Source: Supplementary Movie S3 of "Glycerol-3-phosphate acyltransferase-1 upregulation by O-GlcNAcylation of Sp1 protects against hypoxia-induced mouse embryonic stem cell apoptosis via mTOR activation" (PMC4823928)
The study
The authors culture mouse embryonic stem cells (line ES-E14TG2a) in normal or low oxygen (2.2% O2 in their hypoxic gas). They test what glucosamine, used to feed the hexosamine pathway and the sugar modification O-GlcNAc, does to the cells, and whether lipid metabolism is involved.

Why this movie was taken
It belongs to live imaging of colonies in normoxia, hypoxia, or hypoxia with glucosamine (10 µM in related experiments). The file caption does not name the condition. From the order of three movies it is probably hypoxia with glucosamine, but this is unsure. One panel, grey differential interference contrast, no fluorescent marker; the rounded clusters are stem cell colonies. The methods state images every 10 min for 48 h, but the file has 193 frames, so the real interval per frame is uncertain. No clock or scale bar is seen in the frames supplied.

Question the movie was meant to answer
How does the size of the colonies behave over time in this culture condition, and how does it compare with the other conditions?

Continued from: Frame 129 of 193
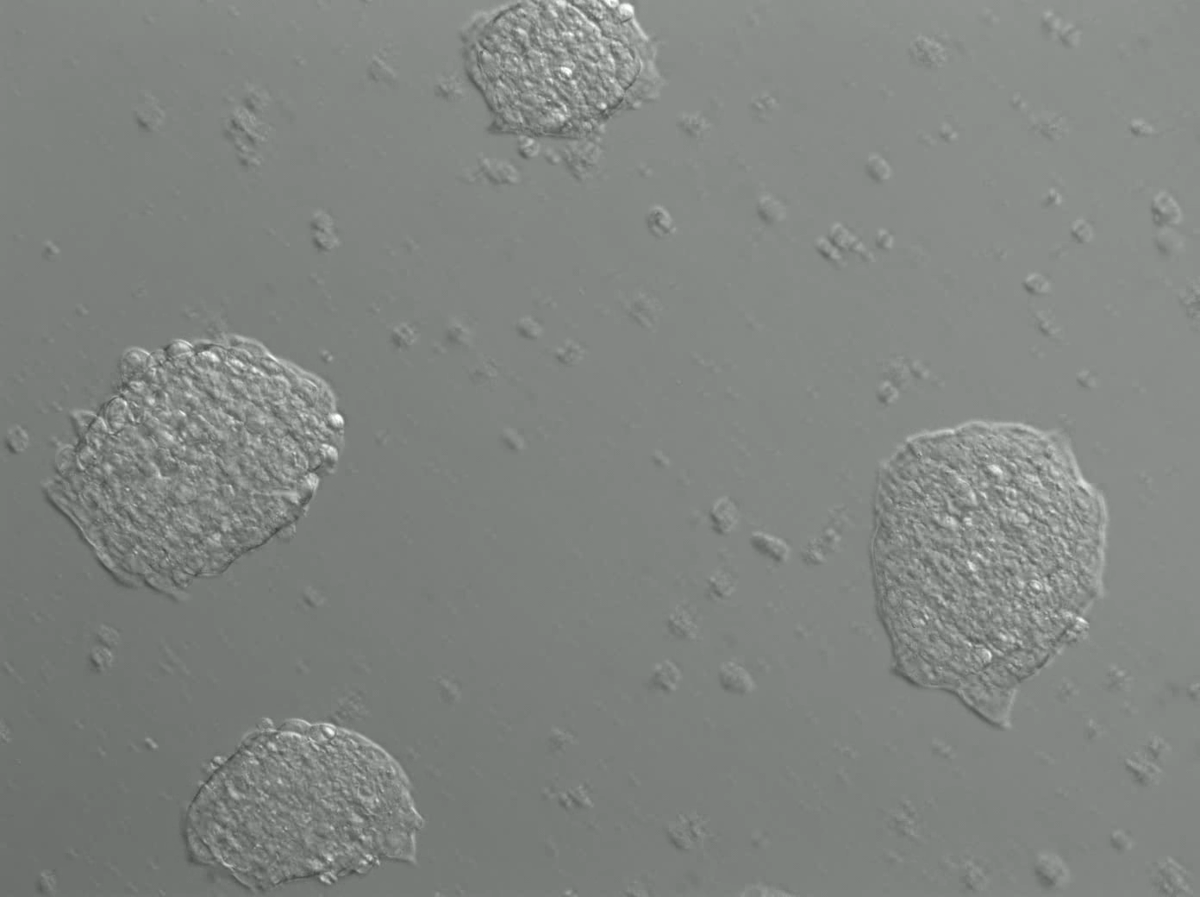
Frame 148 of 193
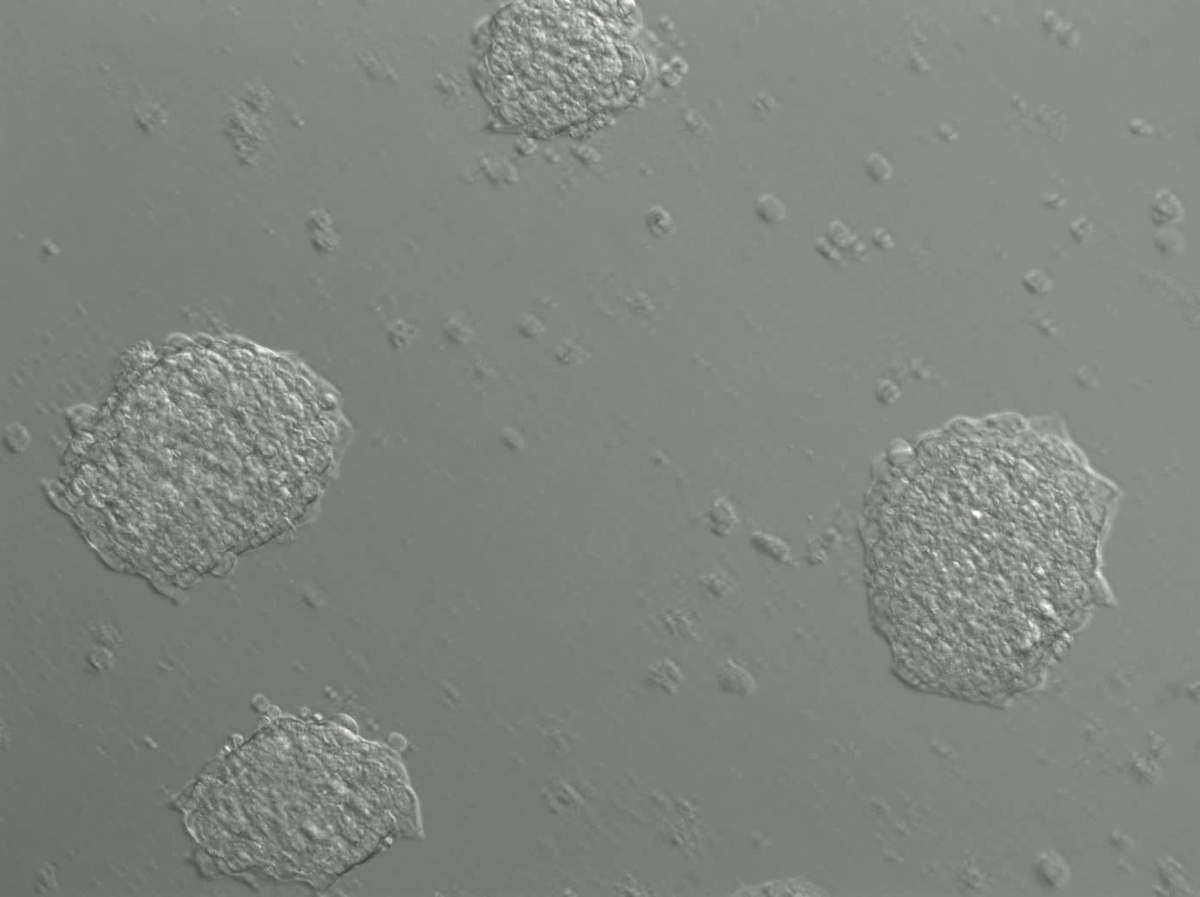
The colonies are no longer behaving alike: the left one has almost stopped widening, while the right-hand and lowest ones still expand slowly. Over about 3 to 5 h the left gained only about 3% in outline, and the other two roughly 7 to 9%, close to their earlier pace. All are below the 11 to 22% that known division rates would give a dome of constant shape. Slower division, upward piling or cell loss could each explain this.

The right-hand colony withdrew its lower point over roughly 2 to 3 h and rounded that end, while an adjacent flank stretched into two corners with a concave rim between them, which added to its width. Contractile cells probably pull between new adhesions there, as on the left colony, whose own concave rim persists.

The left colony's bright rim cells mostly disappeared as a thin skirt spread from that flank, so they probably flattened or rejoined the colony. Its surface cells now look more distinct, perhaps from weaker compaction, though focus could contribute. The lowest colony gained clear, rounded bodies protruding from its upper rim, some lasting several frames; they may be large blebs or cells being extruded, and death is possible but unproven. The colony entering at the lower field edge keeps advancing.

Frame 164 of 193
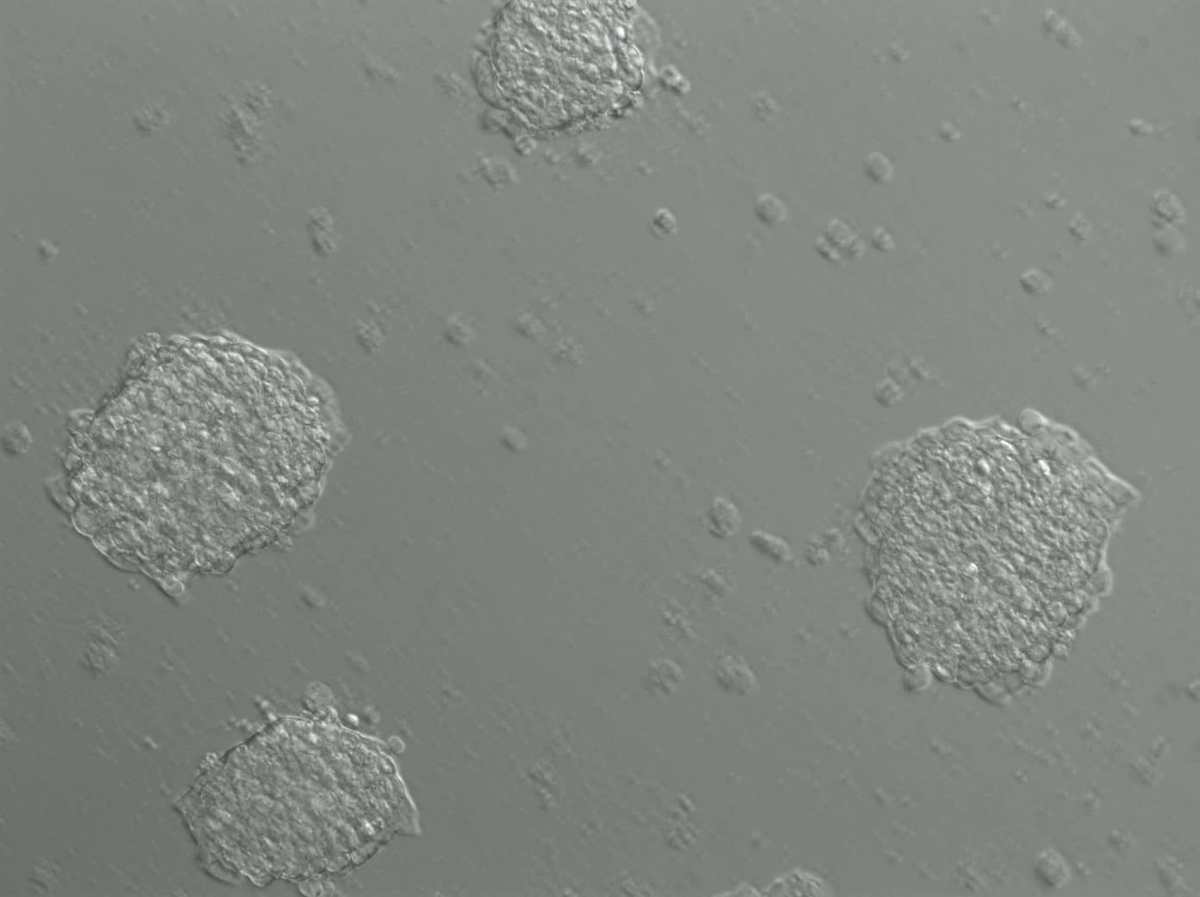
Outline growth has now essentially stopped in the three measurable colonies, though their edges stay active. Over roughly 3 to 4 h, known division rates would widen a dome of constant shape by about 10 to 15%. Slower division, upward piling, contraction or cell loss could be offsetting that gain.

The lowest colony gives the best evidence for loss. Clear bodies swelled along its upper rim, then a larger, granular rounded body persisted just outside while the rim beneath became smooth and taut. Neighbours probably closed the boundary by actomyosin tension after extruding cells or fragments; the granularity suggests death but cannot prove it.

The right-hand colony drew its upper corner into a longer point, while its lower corner withdrew and the concave rim between them broke into scallops. The left colony's rim also became scalloped, so the contractile edge I called stable was only long-lived. Bright rounded bodies appeared within the right-hand colony and soon disappeared, again favouring transient rounding, possibly mitosis, over accumulating death.

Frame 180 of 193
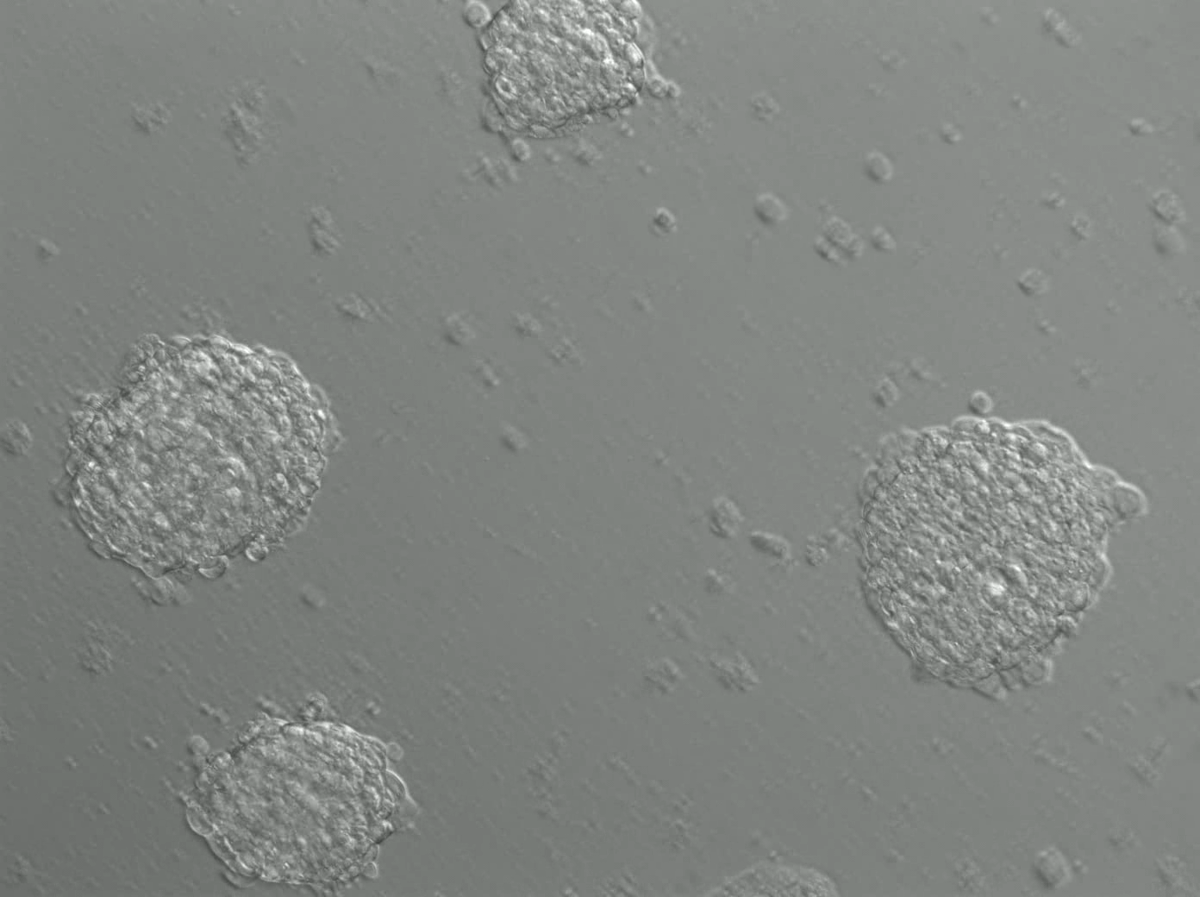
The colonies are now drawing in slightly rather than expanding. Over roughly 3 to 4 h, the left colony lost a few percent of its outline and the lowest about as much, while the right-hand colony held steady. Thin flaps and pointed corners withdrew as their rims rounded, so weaker substrate grip with continued cortical tension probably contributes. Cells may therefore be piling into a taller dome, and a smaller outline need not mean fewer cells.

Some loss is also visible. At the left colony's lower tip, a cell or large fragment rounded up, separated within about 1 to 2 h, and stayed outside as a granular body while the rim behind it rounded off. This resembles the earlier shedding from the lowest colony and suggests death, without a viability marker to confirm it. One body seems too little to explain the plateau.

The right-hand colony's long upper point became a clear, rounded lobe that has persisted, consistent with an anchor releasing. Another rounded body now lies just outside its upper rim; its fate is unknown.

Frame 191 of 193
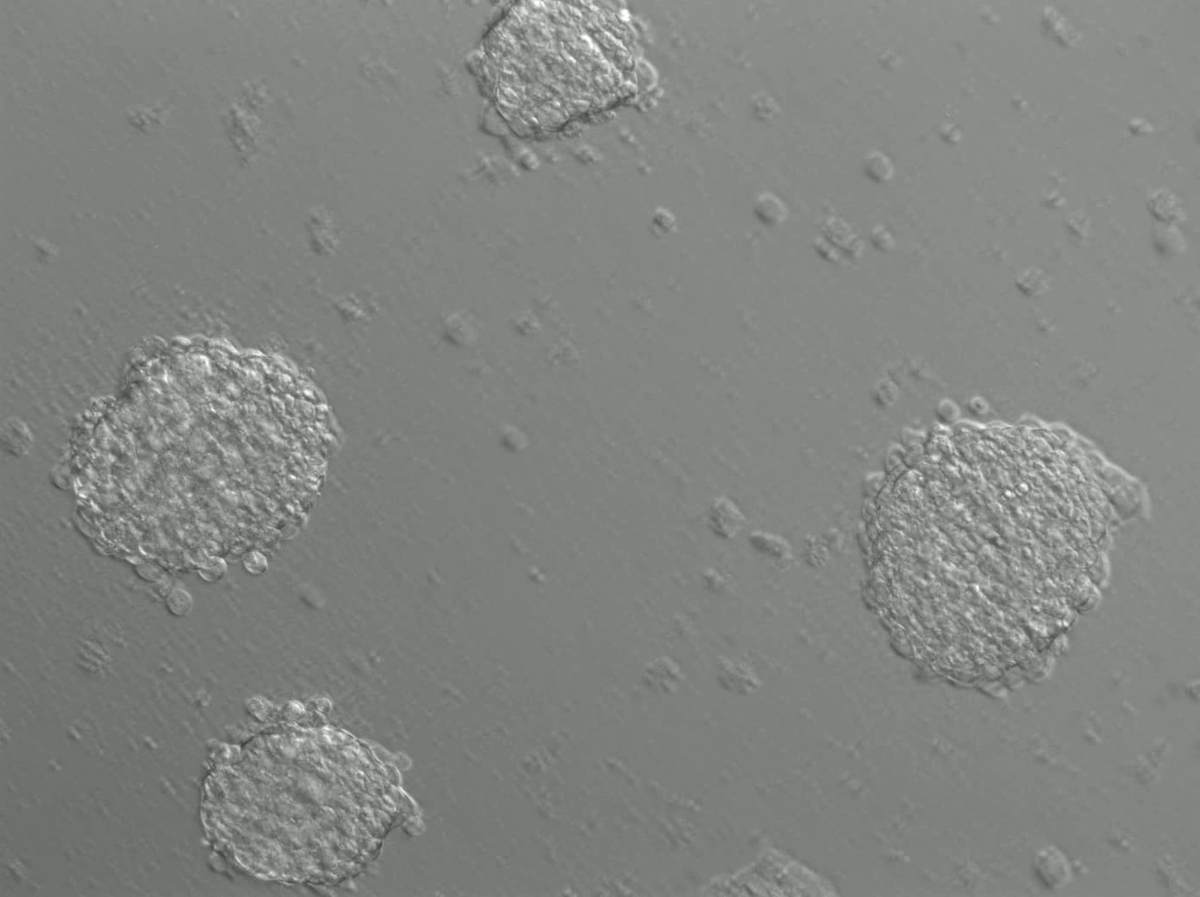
The three measured colonies remain on their plateau, while rounded cells or fragments gather along the rims. Over roughly 2 to 3 h, the left and right-hand colonies barely changed in outline, while the lowest dome lost several percent as one flank drew in.

The plateau is not shared by every colony: the one at the lower field edge pushed its margin further into view and briefly drew it into a peak. Only part of it is visible, so spreading, growth and movement cannot be told apart.

On the lowest colony's upper side, small bodies became larger, rounded ones outside a taut, smooth rim. On the left colony, a rounded body appeared beside the granular one at its lower tip and moved outward in a short chain still touching the rim, so the separation I reported earlier was probably incomplete. Nearby, another cell rounded up against the rim and has stayed there. Weakened adhesion with cortical tension could expel such cells; death or mitotic rounding is also possible. Loss now probably contributes more to the plateau than the single body seen earlier.

The right-hand colony's clear lobe flattened into a broad flap, so substrate grip there was regained. Whether this early expansion and late plateau depends on hypoxia or glucosamine needs the other movies.

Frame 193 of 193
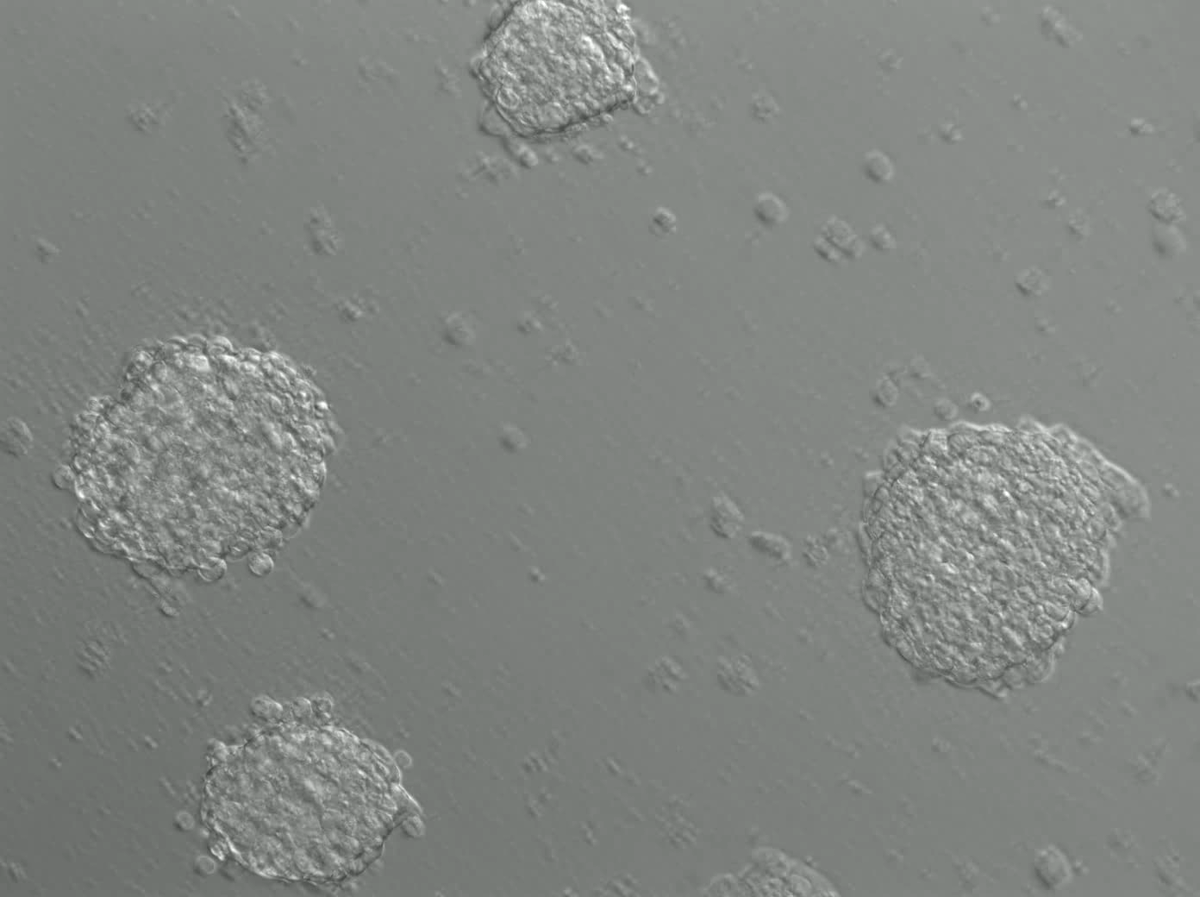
The measured colonies finish on their plateau: outlines did not measurably change over about 20 to 30 min, while single rim cells kept changing. At the left colony's lower tip, the rounded body faded and collapsed within one frame, leaving a thin strand ending in a small knob. It had held its round shape for about 1.5 h or more, far longer than a single bleb usually lasts, so sudden deflation suggests that a detached, dying cell ruptured. Withdrawal of a large bleb or a tethered cell is less likely but possible, and no viability marker can decide. The neighbouring bulge persists against the rim.

On the lowest colony, the cluster along the upper rim remains, and two rounded bodies are now clear beside its lower left flank. Blebbing or extrusion could produce these. The right-hand colony's paired bright bodies disappeared, again favouring transient events, perhaps mitosis, over accumulating debris.

Overall, the measurable colonies expanded early, partly by spreading, then stalled while staying intact, although the colony at the lower field edge was still advancing late on. Slower division, upward piling and cell loss remain unseparated, and any oxygen or glucosamine effect needs the companion movies.

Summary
Mouse embryonic stem cell colonies grow as adherent clones. Division adds cells, adhesion and cortical tension keep them together, and basal grip on the substrate sets how far the dome spreads. The 193 frames fill the stated 48 h exactly at 15 min per frame; at 10 min they would cover 32 h. The three measurable colonies expanded and then stalled. They began as smooth, compact domes and widened fastest up to about frame 81 (13 to 20 h), often faster than known division rates (a cycle of 11 to 14 h in serum, PMC6541595) allow for a dome of constant shape, so spreading added to growth. The left colony levelled off first, by about frame 125 (21 to 31 h). The right-hand and lowest ones kept gaining until about frame 150 (25 to 37 h). Afterwards the left and lowest drew in slightly as corners withdrew, while the right-hand one held its area. A fifth colony entered from the lower field edge from about frame 120 and was still advancing late in the movie. Edge cells blebbed, rounded and changed anchors throughout. Late on, rounded bodies gathered at the rims, especially on the lowest colony, and one at the left colony's tip collapsed as if a dying cell ruptured. Widespread death was not seen. Division, piling and loss could not be measured separately.

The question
Colony size rose and then plateaued. Outlines reached about 3.1 times their starting area on the left, 3.8 times on the right and about 3 times on the lowest colony, where rim bodies inflate the figure. Frames 1, 40 and 105 show the rise; frames 164 and 193 show the plateau. The uppermost and fifth colonies are cut off by the field edge. This answers the first part for outline area, but only partly for growth, because height and cell number are invisible.

The companion movies allow a cautious comparison. In Movie S1 three colonies enlarged about 4 to 6.5 times and were still expanding at the end. In Movie S2 the two best-outlined colonies enlarged only about 2 and 3 times and also levelled off, at about frames 125 to 150. If the order is normoxia, hypoxia, then hypoxia with glucosamine, low oxygen halts expansion and glucosamine permits somewhat more of it without restoring continued growth. Other work reports slower expansion of these cells at 2% oxygen in serum-free medium (PMC3372480) and glucosamine-stimulated proliferation when GLUT2 carries it in (PMC4911601). The condition labels are inferred, each movie has few colonies and starting sizes differ, so this is suggestive only.

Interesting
1. The colonies did not stall together or at one size: the left stopped before the larger right-hand colony, the lowest stopped at little more than half their area, and the fifth was still advancing. A Movie S1 colony grew larger than any measured here without stopping. A fixed maximum size is therefore unlikely; a limit set by the culture condition, modified by each colony's height or adhesion, fits better. Confidence is moderate. Restoring oxygen or replacing medium at the plateau, with EdU labelling and height imaging, would test it.

2. Surface cells became individually distinct, most clearly on the left colony between frames 105 and 193, while its outline rounded. Movie S2's stalled colonies also became knobbly, whereas Movie S1's stayed smoother, so a focus shift alone is less likely. Weaker compaction or an early change of cell state could explain this. Confidence is low to moderate. E-cadherin, Nanog and Oct4 staining with confocal stacks would separate these.

3. Colony edges formed pointed corners joined by straight or concave rims, and released corners rounded up; one tip on the lowest colony let go within two frames after frame 61. This suggests actomyosin pulling between adhesion sites, with grip weakening late. Confidence is moderate. Live actin and paxillin reporters, laser cutting of a rim and myosin inhibition would test it.

